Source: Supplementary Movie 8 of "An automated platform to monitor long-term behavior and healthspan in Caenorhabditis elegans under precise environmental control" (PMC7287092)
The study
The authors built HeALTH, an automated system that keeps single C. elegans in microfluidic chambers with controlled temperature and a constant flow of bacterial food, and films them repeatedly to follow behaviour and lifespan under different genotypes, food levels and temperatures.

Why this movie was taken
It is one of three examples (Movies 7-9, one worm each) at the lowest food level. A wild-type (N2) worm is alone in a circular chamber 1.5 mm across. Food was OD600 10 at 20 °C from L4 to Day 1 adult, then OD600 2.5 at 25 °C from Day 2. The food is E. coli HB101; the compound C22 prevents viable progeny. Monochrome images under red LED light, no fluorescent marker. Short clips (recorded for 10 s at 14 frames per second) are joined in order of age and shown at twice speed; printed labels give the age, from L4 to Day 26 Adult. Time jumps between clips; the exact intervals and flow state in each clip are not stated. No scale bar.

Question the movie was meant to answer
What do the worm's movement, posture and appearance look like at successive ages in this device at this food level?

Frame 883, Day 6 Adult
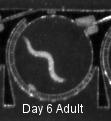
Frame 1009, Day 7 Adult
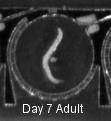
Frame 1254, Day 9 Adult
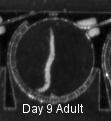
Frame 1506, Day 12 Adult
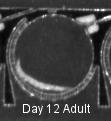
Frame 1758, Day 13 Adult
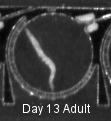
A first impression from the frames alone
Residual motor activity is repeatedly concentrated at the probable tail, while the head end stays quiet. Seen: in most mid and late clips with any active-looking bend, the finely tapered end does the work. It swings on Days 7 and 9, uncurls on Day 10, bends and hooks on Day 14, curls and pulls on Day 18, and curls alone on Day 22. On Day 13 the thin end at the lower wall uncurls, although polarity is unsure there. The other end hardly changes place, except for the head hooking on Day 8. Known: forward locomotion and foraging are normally led from the head, and descriptions of very old worms usually stress remaining head movements. Inference: forward or head drive may fail, or be held in a pause, before tail-initiated or backward drive. Alternatively, a feeding or wall-anchored head leaves only the tail free to move. The notes treat these events one by one and do not combine them as a pattern.

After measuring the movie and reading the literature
Old worm's busy thin end: polarity undecided
In this ageing worm the thinner, dimmer end does most of the bending, but it already did so when the worm was young, and the images cannot show that it is the tail; it is somewhat more likely to be the head, in which case the result is ordinary.

First, what could not be tested: no head or tail marker exists in these movies, so which end is which is inferred throughout.

A worm that has nearly stopped travelling can still bend one end. The first reader saw the bending mostly at the finely tapered end, called it the tail, and suggested that head-led drive fails first with age.

The asymmetry is partly real. The thin end bent more in 10 of 12 filtered clips from Day 6 on. Days 7, 9, 14 and 19 stand up to both measurement and eye; Day 22 agrees by eye. Others do not: Day 6 is nearly still, Day 8 includes blunt-end hooking and tracking jumps, Days 15-16 are wall jitter, and on Day 13 the worm slides toward its blunt end.

It is not an ageing effect. The same bias is present on Days 4 and 5, when the worm is vigorous. This count of two clips in one worm is enough to say the bias did not begin at Day 6 here, no more.

Is the thin end the tail? When worms travelled more than 5 pixels, the more active end led in 10 of 13 clips from four worms. The paper's own curvature plot shows waves starting at the end with most curvature (Fig. 2a). Since healthy worms mostly go forward, the active end is more likely the head. But the test was post hoc, weakens to 11 of 16 at a lower threshold, and would also be passed by a worm driven backward by its tail.

Several results go against me. The thin end itself led in only 4 of 10 clips. Significant bend waves started at the active end in only 4 of 8 clips. In the daf-16 worm the active end was thicker. The quiet end in old clips often has a blob and gap that could be a pharynx. So I give mainly head 60%, mixed ends 25%, true tail 15%.

The thin-end bias repeats in Movie 9 (8 of 8) and Movie 7 (5 of 6), weakly in Movie 1 (4 of 6), and not in Movie 11. The source paper measures whole-animal movement and, in the parts checked, compares no ends. The nearest opened paper, PMC5770877, already describes old worms that move only head or tail; PMC13552477 found no significant change in backward movement. What remains new is small and needs a polarity marker.

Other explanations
A. Mixed polarity, about 25%: the tapered end is not the same anatomical end in every clip, so head and tail events are pooled. For: thin end leads in only 4 of 10; Movie 11 active ends are thicker. Against: 10/12 and 8/8 consistency in Movies 8 and 9.
B. True tail activity with a quiet head, about 15%. For: head is normally rounder than tail (criterion in PMC8903547); blob and gap at the quiet end; Movie 9 D3 travels blunt end first with waves from the blunt end while the thin end bends more (z=-3.3). Against: needs the D4-D5 worm to be tail-driven too, and D4 and D7 to be backward runs.
A failure of forward drive with AGE is the weakest part of the reader's idea, since the bias is present from D4.
Wall anchoring or passive drag explains parts of D9, D13, D15, D16, not D7 or D14 in open chamber. Tracking artefact explains D8 (partly), D15, D16, D25.

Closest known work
PMC5770877 (opened), nearest: Class C old worms do not move forward or backward and can only move head or tail, or twitch when prodded. Same: late-life movement confined to an end, tail included. Left as new: only whether one end dominates within a worm over its life, which these movies cannot assign to head or tail.
PMC13552477 (opened): Day 9 vs young; forward movement less regular, backward duration and frequency not significantly different. On plates, no end-by-end activity; does not support a shift to backward drive.
PMC8903547 (opened): assigns the head by roundness, tail darkness and continuity. Roundness favours the reader; how its brightness rule transfers to this lighting is uncertain.
PMC3604732 (abstract only): head movement becomes more irregular with senescence; crawling on agar.
PMC3391229 (abstract only): curvature wave generated in the head.
PMC5780044 (abstract only): separate forward and backward oscillators; not about ageing.

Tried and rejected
Thinness as head marker: thin end leads in 4 of 10 travelling clips, rejected as a general marker. Active end leading: 10/13, but 11/16 (p=0.105) at a 4 px threshold, and post hoc. Wave direction against shuffled time: 4 of 8 significant clips start at the active end; fast swimming aliased because every 4th-6th frame is kept. Movie 11: waves start at the active end on D2 and D4, but that end is thicker (no shuffle test). Blob and gap as anatomical marker: fits a pharynx in the quiet end, but a rectal/tail feature is not excluded. L4 and Day 1 clips: contrast too low or motion too fast. D7 mid-body protrusion: too central.

